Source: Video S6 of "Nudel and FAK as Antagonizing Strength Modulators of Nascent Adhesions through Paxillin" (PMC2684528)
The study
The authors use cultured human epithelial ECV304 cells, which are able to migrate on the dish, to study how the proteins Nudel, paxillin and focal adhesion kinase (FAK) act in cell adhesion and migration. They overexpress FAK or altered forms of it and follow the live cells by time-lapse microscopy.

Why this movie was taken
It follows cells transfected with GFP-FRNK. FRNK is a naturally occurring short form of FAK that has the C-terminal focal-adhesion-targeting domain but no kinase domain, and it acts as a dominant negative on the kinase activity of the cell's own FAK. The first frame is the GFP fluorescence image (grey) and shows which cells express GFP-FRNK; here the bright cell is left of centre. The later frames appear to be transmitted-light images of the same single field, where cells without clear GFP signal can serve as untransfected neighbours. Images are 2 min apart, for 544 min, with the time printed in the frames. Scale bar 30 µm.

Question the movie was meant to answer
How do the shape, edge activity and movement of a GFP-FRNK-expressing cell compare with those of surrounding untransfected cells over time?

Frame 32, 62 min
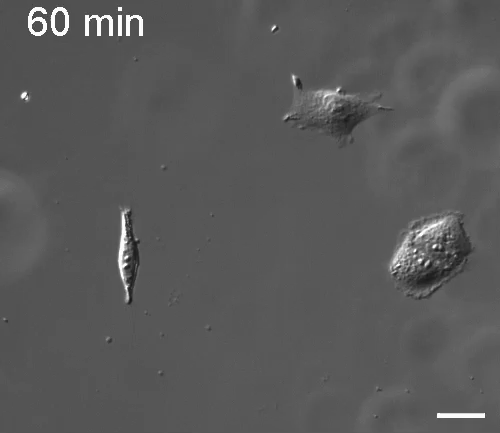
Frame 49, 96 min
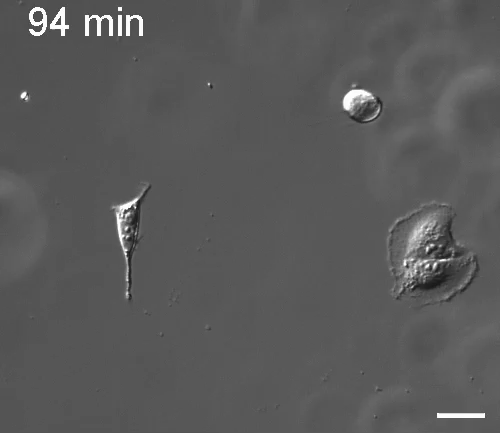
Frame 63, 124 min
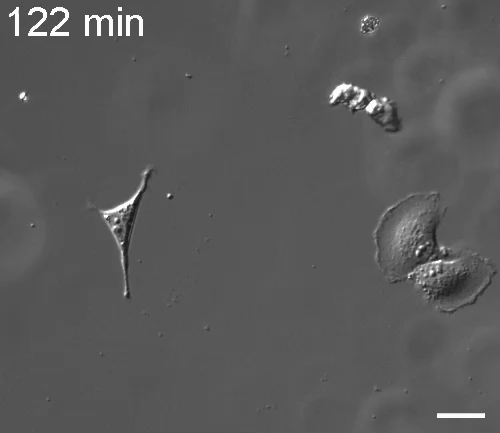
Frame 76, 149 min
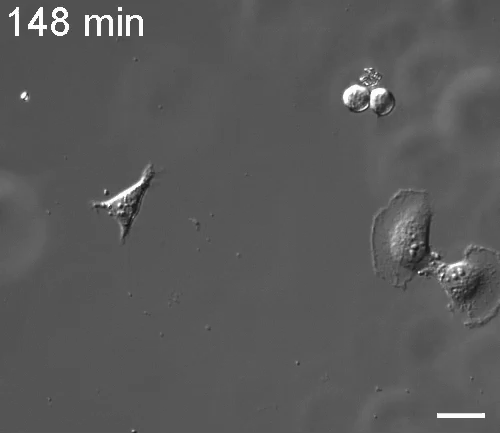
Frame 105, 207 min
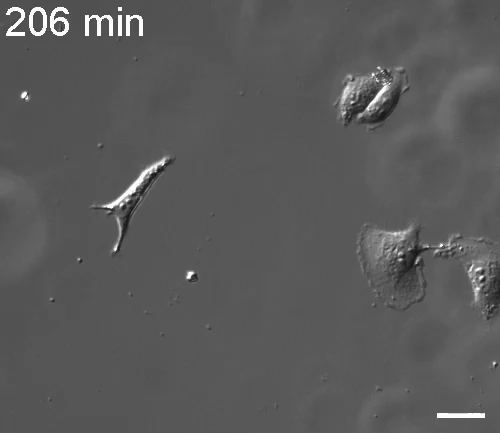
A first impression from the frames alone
In the GFP-FRNK cell, the arm depleted of cytoplasm tends to be the anchor that fails next. Seen in frames: the tail was a thin process before the 44-54 min release and a thin tether before the 136-138 min release. The side process had thinned to a fibre before it vanished at 292-294. The upper arm thinned as the body slid toward the lower tip from about 328 to 390, before it failed at 410-418. Other arms held meanwhile. Inference: the position of the thick body may choose the failing anchor, through lost supply of adhesion components, uneven tension, or simply because a thin arm has a small adhesion. By 544 the body has moved up and the lower arm has a narrow neck, so this idea predicts that the long-held lower tip fails next, after the movie ends. Against it, the nucleus drifted slightly toward the tail before the first release.

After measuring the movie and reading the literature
Thin, stretched cell arms often let go next
In one cell making GFP-FRNK, the arm that let go was the thinnest in three of four releases, but being the longest arm fitted equally well, thin arms could also hold for over an hour, and the cause was not tested.

What is untested comes first. This is one FRNK cell with four releases; no other FRNK film exists, adhesions and forces were not imaged, and the film stops before the predicted next failure. No cause can be assigned.

The four releases are real: lower tip (frames 24-26), lower tip again (70-71), side arm (147-149), upper arm (207-210). Measured 4-14 um from the tip, the failing arm was thinnest in three of four. At the second release the lower arm (3.6 um) failed while the side arm (2.3 um) held. This exception persists at three thresholds and three of four windows; a window nearer the body reverses it and gives four of four. Random choice reaches three of four 19% of the time.

Being the longest arm also scores three of four. Width and length anticorrelate in all three arms (Spearman -0.41 to -0.76), so the two cannot be separated. Nor does thinness time a failure: the side arm was thinnest for about 150 min before its release, and the lower arm was thinnest for about 80 min, held, and refilled as the body slid back. Clear final thinning preceded only the second release; it was mild at the fourth and absent at the first and third.

In the hour before the second and fourth releases the body moved at least 9 um away from the failing tip, which happens in 12% of comparison arm-hours; the third showed about 5 um, the first none. I infer that moving the body away stretches an arm, thins it and loads its adhesion. That fits two of four events well.

FRNK is not needed for thin-tail release. In the FAK-Opn cell the failing arm was thinnest in three of four events, with single-frame exceptions, and the fourth could not be decided. This supports the reader's association and corrects my first use of one event as a counterexample. Longest again scores three of four there. A control cell and an untransfected neighbour also lose thin tails, but a control tail also refilled. Pooled, six of eight is suggestive only.

The paper reports low motility and no active protrusions in 21 of 21 FRNK cells. Fig 6C-D, Fig S6C-D and Fig 7 do not show release order. The nearest paper opened, PMC12757058, already describes arms competing through cell elasticity and load-sensitive adhesion. What is left as new is a width ranking in one FRNK cell. The association is plausible and ordinary; the idea that cytoplasm depletion chooses the anchor remains open.

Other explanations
(1) Loss of cytoplasm or adhesion supply itself picks the next anchor. For: 3 of 4 FRNK and 3 of 4 Opn releases from the thinnest arm. Against: at R2 a thinner side arm held, in 3 of 4 windows; the lower arm was thinnest for about 80 min and refilled. Not excluded; about 0.12. (2) Chance: anchors fail independently and one of 2-3 arms is always thinnest. FRNK alone p = 0.19 (0.028 in one window); pooling with Opn gives 6 of 8, about p = 0.06 by my arithmetic, post hoc. About 0.2. (3) Nucleus or microtubule-organising-centre position selects the arm (as in PMC7265309). Against: R1, and Opn event E1, where the nucleus by eye lay near the releasing end. No marker; about 0.05. (4) Floating debris at R4 (frames 204-205): slip starts only at 208; about 0.03.

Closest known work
Nearest: PMC12757058 (opened at passages): branched endothelial cells and macrophages on adhesive networks; arms compete through shared cell elasticity and force-dependent slip-bond adhesion, and losing arms retract. Same: multi-arm competition and load-dependent loss. Differs: patterned tracks, no FRNK, no width-based rule in passages read. PMC7265309 (opened at passages): dendritic-cell protrusions remote from the MTOC retract through microtubule loss and RhoA; differs in amoeboid cells without such anchors. PMC7463699 (opened at passages): FAK-depleted Rat2 fibroblasts elongate, sometimes by failed tail retraction and reversal; no release rule. PMC10082854 (search abstract only): FRNK stabilises focal adhesions under genotoxic stress. Left as new: only a width ranking before 4 releases in one FRNK cell.

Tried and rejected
First width metric (mean of the sub-half-width arm) rejected: unstable body centre and very short arm windows. Hazard count: thinnest 3 releases in 246 arm-frames vs 1 in 350 for other arms; longest gave identical numbers, so it does not discriminate. Correction to my first reading: I had used Opn event E1 (frames 34-38) as a counterexample; hand-picked tips show the failing end WAS thinner (4.5-5.5 vs 13-14 um), so it supports the width rule and counts only against nucleus position. Other Opn events at 4-14 um: E2 failing 5.3, 5.2, 3.4 um, thinnest at frames 126, 128, 130, but not at 122 (4.9 vs 2.5 um for the lower arm). E3 failing 3.0, 2.0, 4.2 vs upper-left 4.7, 4.4, 4.4; the third arm ended in a filopodium and reads near 0, so undecidable. E4 failing 4.7, 3.3 vs 5.5, 5.0 at frames 226, 229; at 232 the rival tip read 1.6 um, again on a thin tip extension. Control S1: a beaded thin tail (frame 75) refilled by frame 95. Registration before frame 105 failed because the cell tail entered the window.

